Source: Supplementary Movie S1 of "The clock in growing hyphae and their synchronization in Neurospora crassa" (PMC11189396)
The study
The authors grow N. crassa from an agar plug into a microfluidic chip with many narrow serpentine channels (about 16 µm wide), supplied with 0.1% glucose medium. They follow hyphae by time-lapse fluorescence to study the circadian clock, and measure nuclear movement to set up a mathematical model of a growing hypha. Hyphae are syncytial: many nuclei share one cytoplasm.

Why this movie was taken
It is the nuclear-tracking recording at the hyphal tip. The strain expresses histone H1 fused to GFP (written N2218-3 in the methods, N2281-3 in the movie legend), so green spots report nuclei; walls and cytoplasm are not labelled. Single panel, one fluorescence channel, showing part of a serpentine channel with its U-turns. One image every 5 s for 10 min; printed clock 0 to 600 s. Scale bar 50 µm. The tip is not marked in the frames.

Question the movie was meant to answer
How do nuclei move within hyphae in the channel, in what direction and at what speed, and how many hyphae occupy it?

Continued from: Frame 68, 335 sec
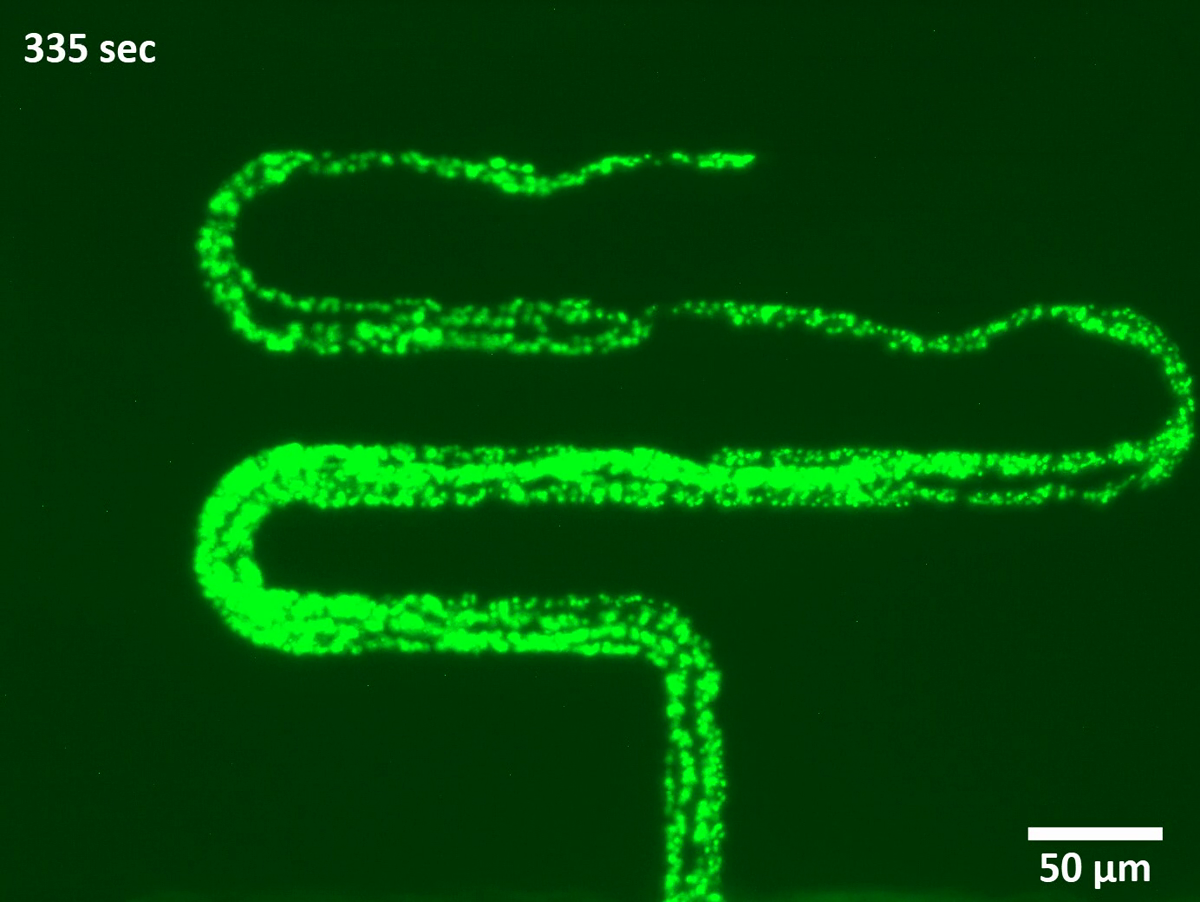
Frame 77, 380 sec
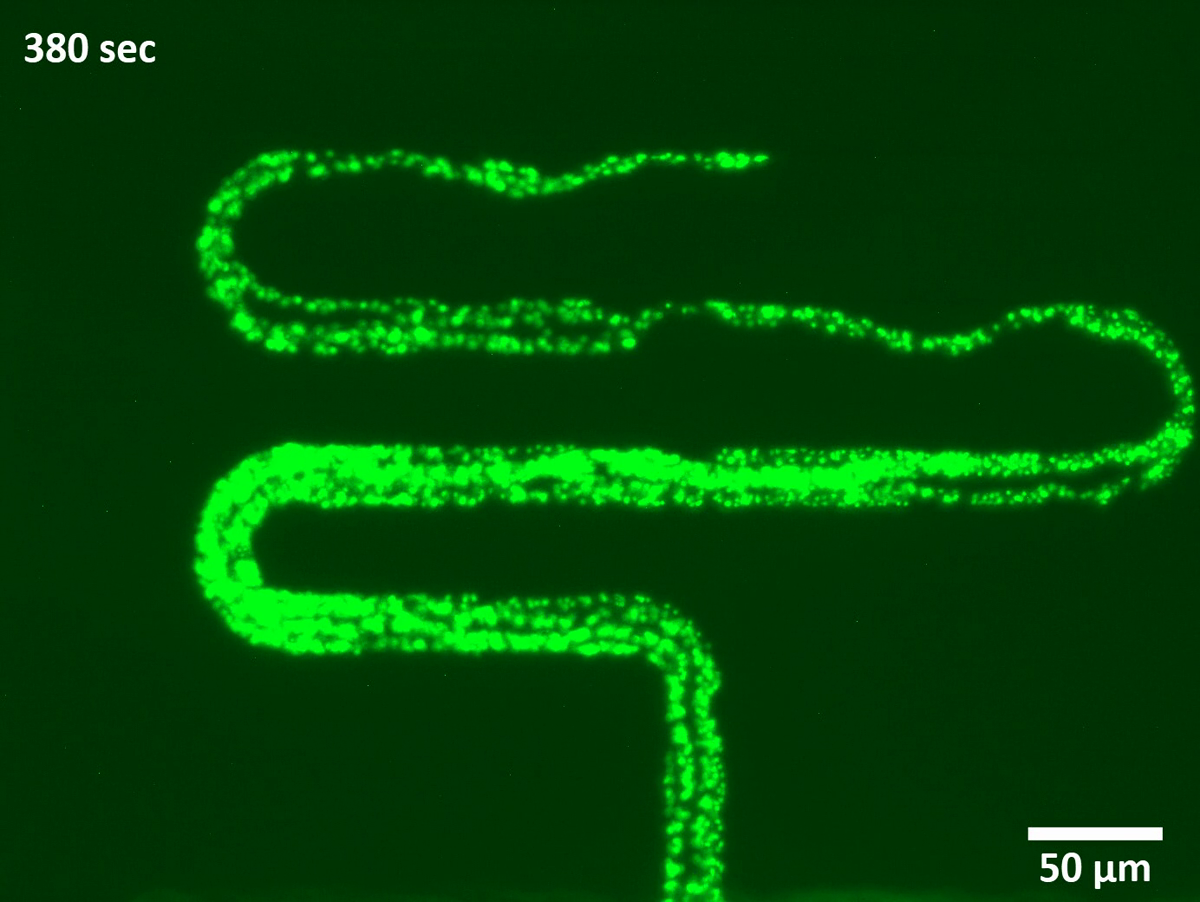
The hypha keeps advancing its leading nuclei in single file: the foremost one gains about 5 µm in 45 s, near 6 to 7 µm/min, close to the previous pace. This is another modest fluctuation rather than a stall.

At the wider stretch behind the front, nuclei again separate around a nucleus-poor space, distinct by 360 s and still there at 380 s. Its return to the same place makes chance regrouping less likely here. A vacuole or the local shape of the tube could be steering nuclei around it, but neither is labelled. The stretch itself continues to creep sideways across the channel.

At the split, nuclei gather where the outer strand begins, while a short gap opens in the slender hypha just upstream of the neck, with a few nuclei still between. Supply remains patchy, though the neck is not empty this time.

The moving part of the former clump travels about 10 µm further along the outer strand, faster than the front. Its bright remnant and the dense group inside the trunk's bend hold their places while neighbours pass. Overlap still hides the trunk's hyphal number.

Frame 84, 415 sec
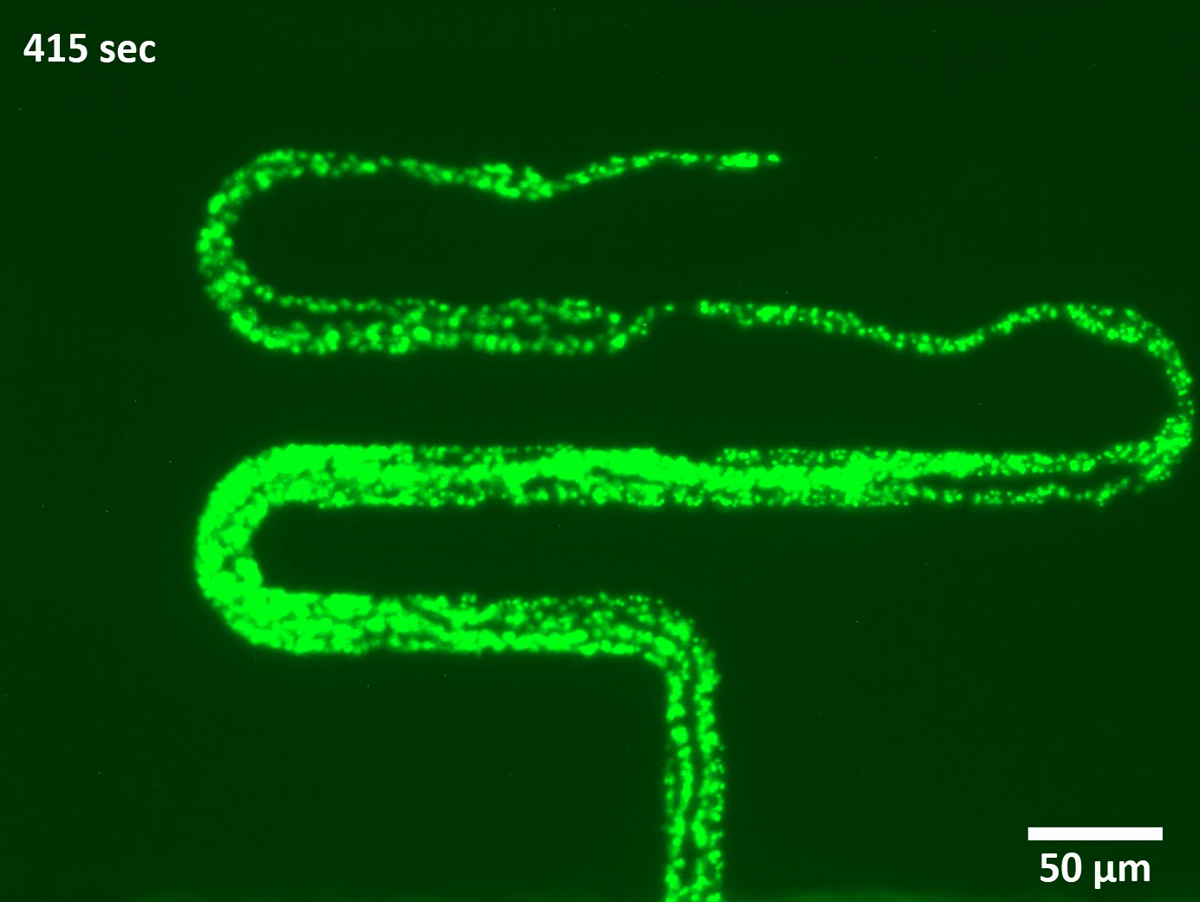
The hypha speeds delivery to its front again: the foremost nucleus gains about 4 to 5 µm in 35 s, near 8 µm/min, with no abrupt jump. By 415 s a small space separates it from the compact group behind, so part of the gain may be slippage relative to its neighbours rather than faster apical growth. The wider stretch behind shifts sideways by about another 1 µm.

At the split, nuclei form a loose chain around 400 s, and the gap that lay just upstream then moves into the neck by 415 s. The gap is carried tipward along with the nuclei on either side of it, so part of the patchy supply is uneven spacing within the stream rather than a gate opening and closing at one point. The remnant of the clump in the outer strand still holds its place.

The trunk's bend stays about as crowded as before, with no clear accumulation. In the entry segment, the central file is sharp again, curving beside the streaming lane; nuclei realigning within one tube could explain its changing clarity. The count stays open beyond the two or more tubes suggested by their different motion.

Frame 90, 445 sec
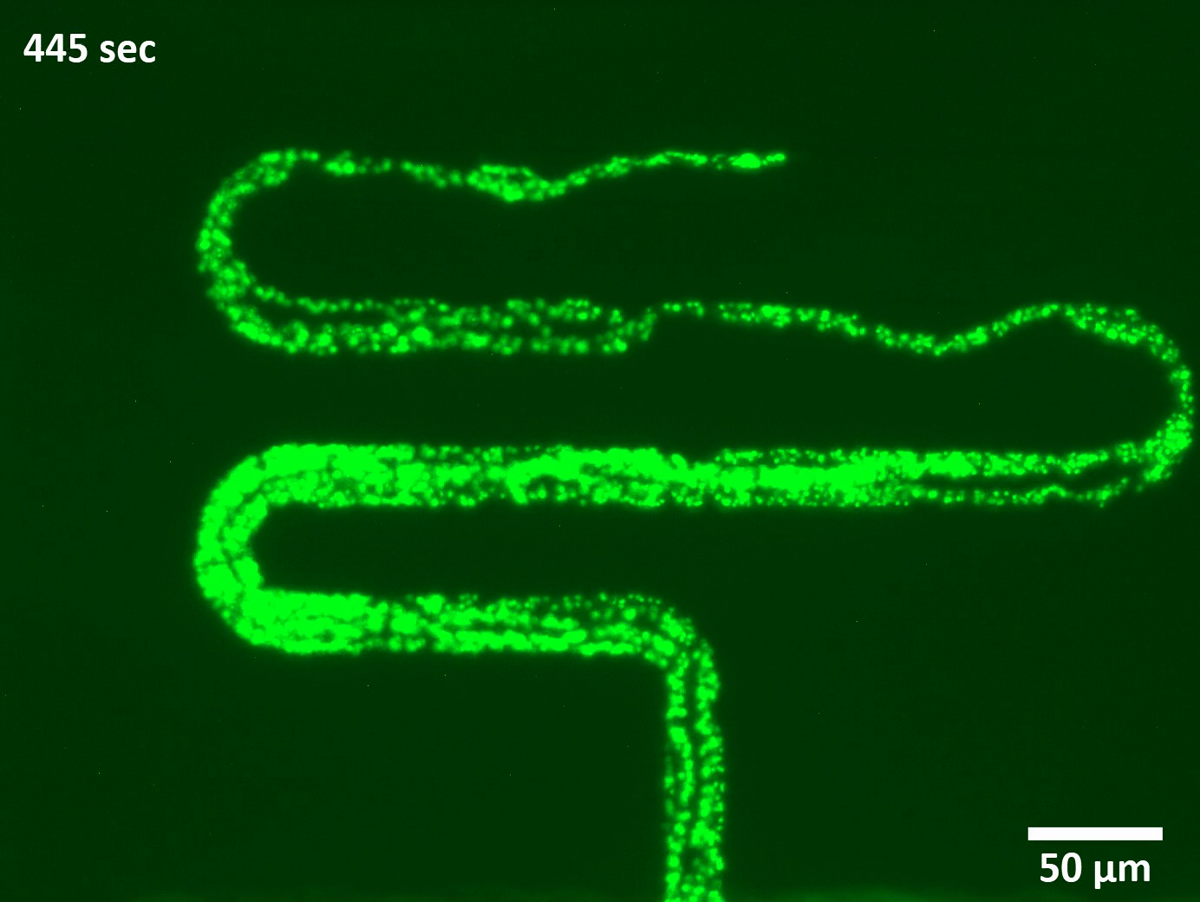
The hypha slows delivery to its front again: the foremost nucleus gains only about 2 to 3 µm in 30 s, near 5 µm/min, while the compact group behind moves slightly further and closes the space between them. Nuclei therefore do shift relative to one another here, so part of the earlier burst was probably slippage. Behind them, a new gap opens just past the bend, and nuclei again line both sides of a nucleus-poor space at the wider stretch. Its third appearance there favours a persistent local cause over chance.

At the split, the gap is carried on into the junction by about 435 s, and the nuclei following it span the neck as a loose chain by 445 s. Over 40 s the gap has moved about 10 to 13 µm, so it travels with the stream, faster than the front advances.

In the trunk's bend, narrow dark seams run along its length. They could be boundaries between neighbouring hyphae, supporting several tubes there, but could also be lanes between nuclear files; without labelled walls, the count stays open.

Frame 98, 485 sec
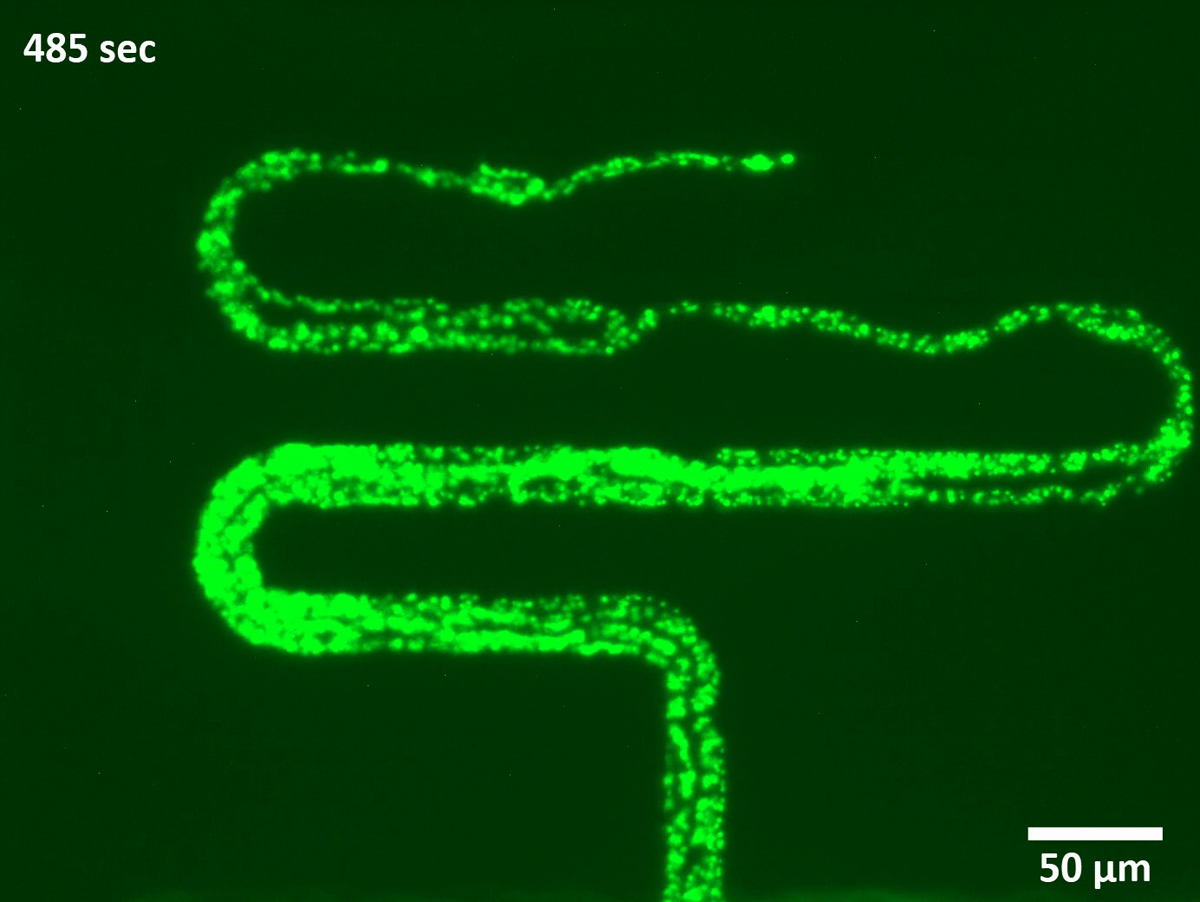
The hypha keeps supplying its front slowly: the foremost nucleus gains about 3 to 4 µm in 40 s, near 5 µm/min, a little faster toward the end. The bright group behind it advances by about as much. A clear space now isolates the leading nucleus, but since both moved a similar distance, nuclei between them have probably regrouped rather than the leader racing ahead.

The wider stretch has bowed further across the channel, about 8 µm since the start, and a few nuclei now mark a corner on the side it is leaving. The tube there is being displaced, though nothing labelled shows what pushes it.

At the split, nuclei at the rear end of the inner strand now bridge toward the outer one, so the two rows close around a nucleus-poor space. This favours a connection, as at a branch point, though overlapping tubes could look alike; the inner strand still shows little net flow. The slender hypha's neck stays populated, with a short gap upstream. A bright nucleus in the outer strand stays put while its neighbours shift, so it is probably held or sheltered from flow.

In the trunk's bend, a lengthwise seam remains recognisable, somewhat favouring a boundary between tubes.

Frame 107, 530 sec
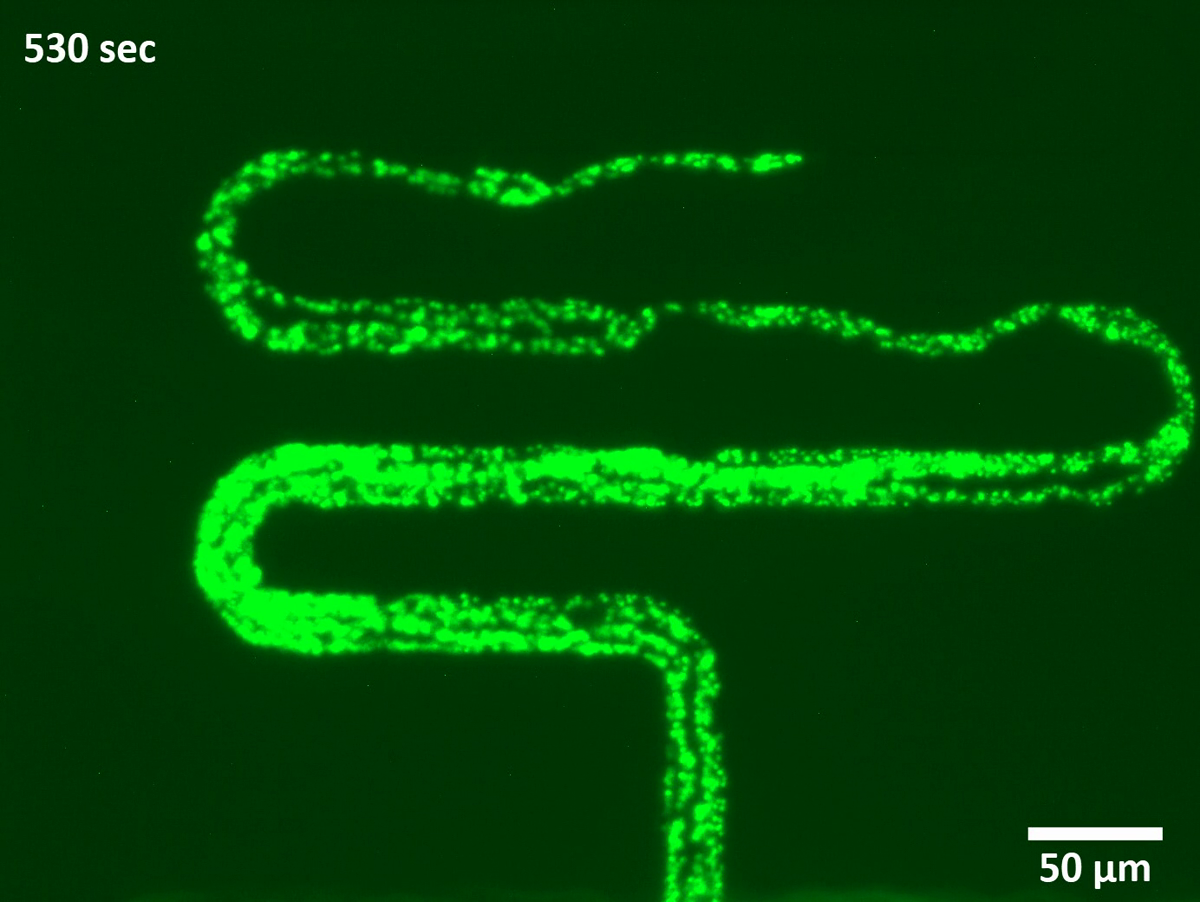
The hypha moves its front on more slowly: the foremost nucleus gains about 3 µm in 45 s, near 4 µm/min, all of it before about 510 s, and then stands still. The bright group behind catches up by then, closing the clear space, and the leading nuclei later string out in a short file. Nuclei thus keep shifting relative to one another while the front itself advances slowly.

At the split, a gap of about 7 µm forms in the slender hypha just behind a few nuclei that linger in the neck. Supply thins without stopping, since upstream nuclei keep streaming toward it. The bright nucleus in the outer strand holds nearly in place through most of the interval, supporting tethering or shelter from flow.

In the trunk, the seam in the bend is partly obscured by overlapping nuclei, with only a slight rise in crowding. The dense packing ends abruptly in the run toward the entry, and an oblique row of nuclei holds position across the other run. Septa or tube junctions could cause either, but saturation and unlabelled walls leave this a guess.

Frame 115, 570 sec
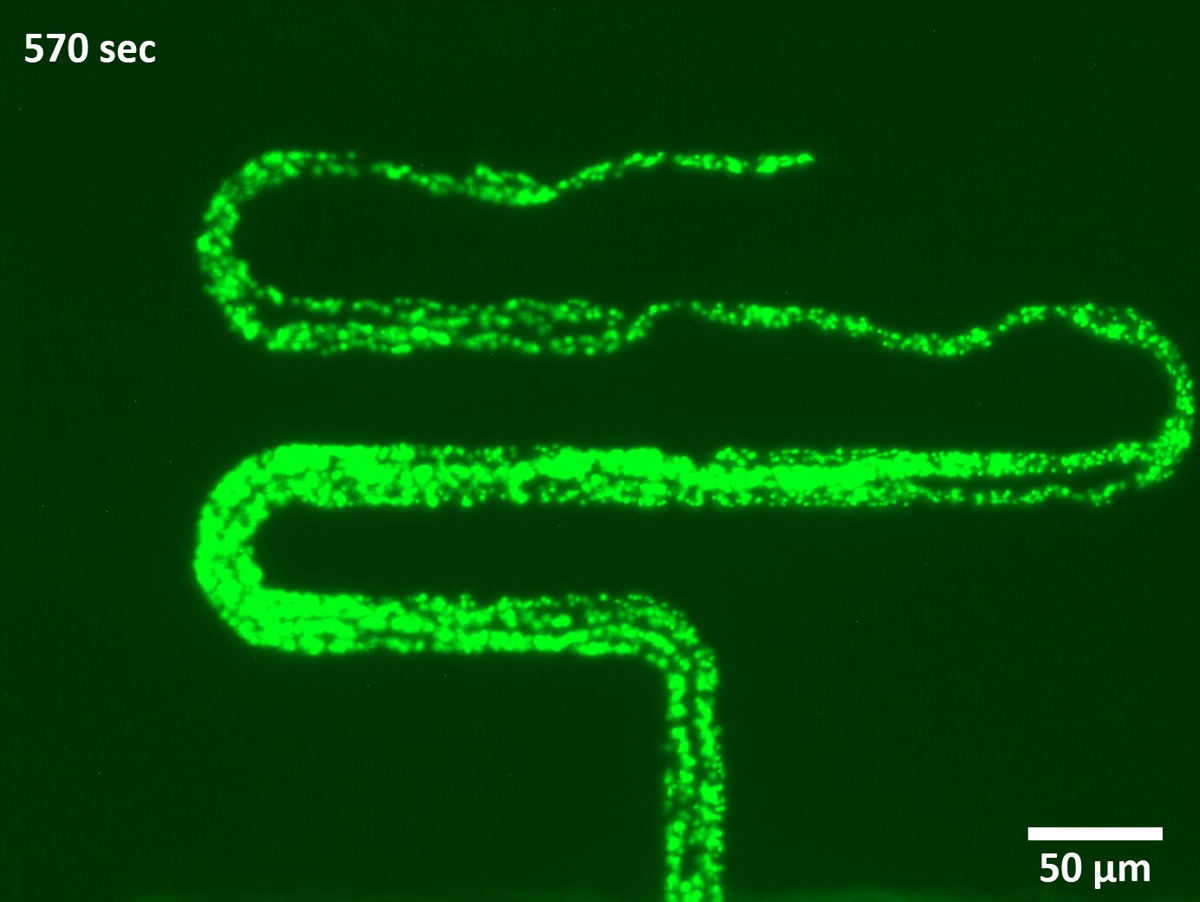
The front resumes its advance: the foremost nucleus gains about 4 to 5 µm in 40 s, near 6 to 7 µm/min, fairly steadily after its standstill. At the wider stretch behind it, nuclei close in on the nucleus-poor space and gather toward its forward end, while the tube's sideways shift slows almost to a stop.

At the split, the supply stays sparse but unbroken. One nucleus lingers in the neck from about 550 to 565 s with another moving up behind it; by 570 s the nuclei ahead have strung out and those behind have moved forward. The gap upstream shrinks in 5 s from about 9 µm to about 5 µm, making the chain look almost continuous. Nuclei need only move about 3 µm to do this, near 0.6 µm/s, similar to the single nucleus that crossed here earlier, so no sudden release is needed. Flow quickened in a narrow neck would suffice, though motors cannot be excluded.

In the trunk, the densely packed nuclei toward the entry lose their abrupt edge and loosen into separate rows. That argues against a fixed septum setting that edge; the hyphal count remains open.

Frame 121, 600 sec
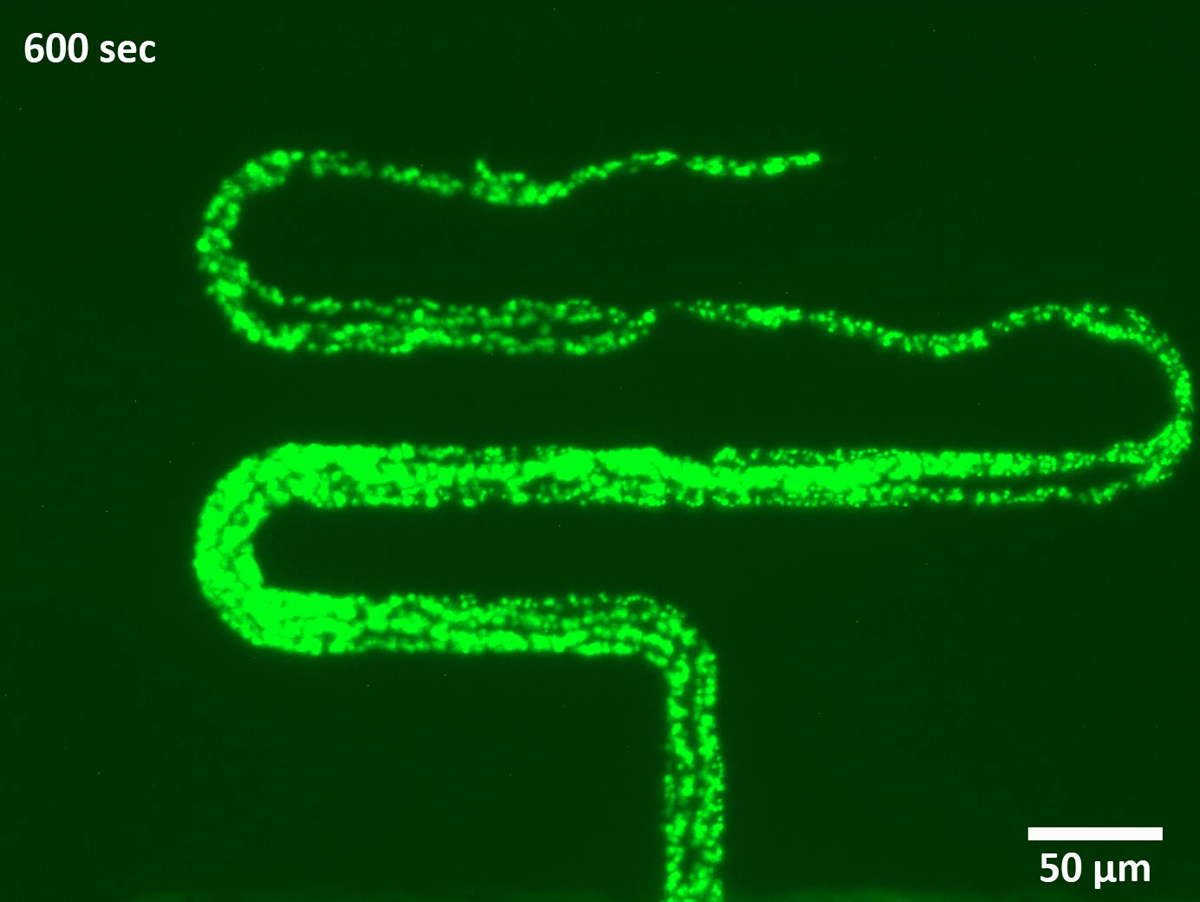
The hypha ends the recording with another thin spell at the split. The chain of nuclei across the neck breaks up by about 575 s, and the neck stays nearly empty to 600 s, with a single nucleus at a time in it, while the slender hypha behind and the outer strand ahead keep streaming tipward. The bright remnant in the outer strand holds its place. One-way streaming with a sparse, narrow neck fits bulk flow but does not exclude motors.

The foremost nucleus gains about 2 µm in 30 s, near 4 to 5 µm/min. Summed over the movie, the front advances about 56 µm in 10 min, averaging 5.6 µm/min, about half the speed of much of the stream behind it.

At the wider stretch, nuclei now form a short spur off the main file, clear from about 580 s and rising about 2 µm toward the channel side the hypha has bowed away from. A young side branch could explain this, and also the nuclei parting here, so a vacuole is less secure.

In the trunk, the dense packing regains a fairly sharp edge toward the entry, so a fixed boundary is possible again. Several tubes there remain likely but uncounted.

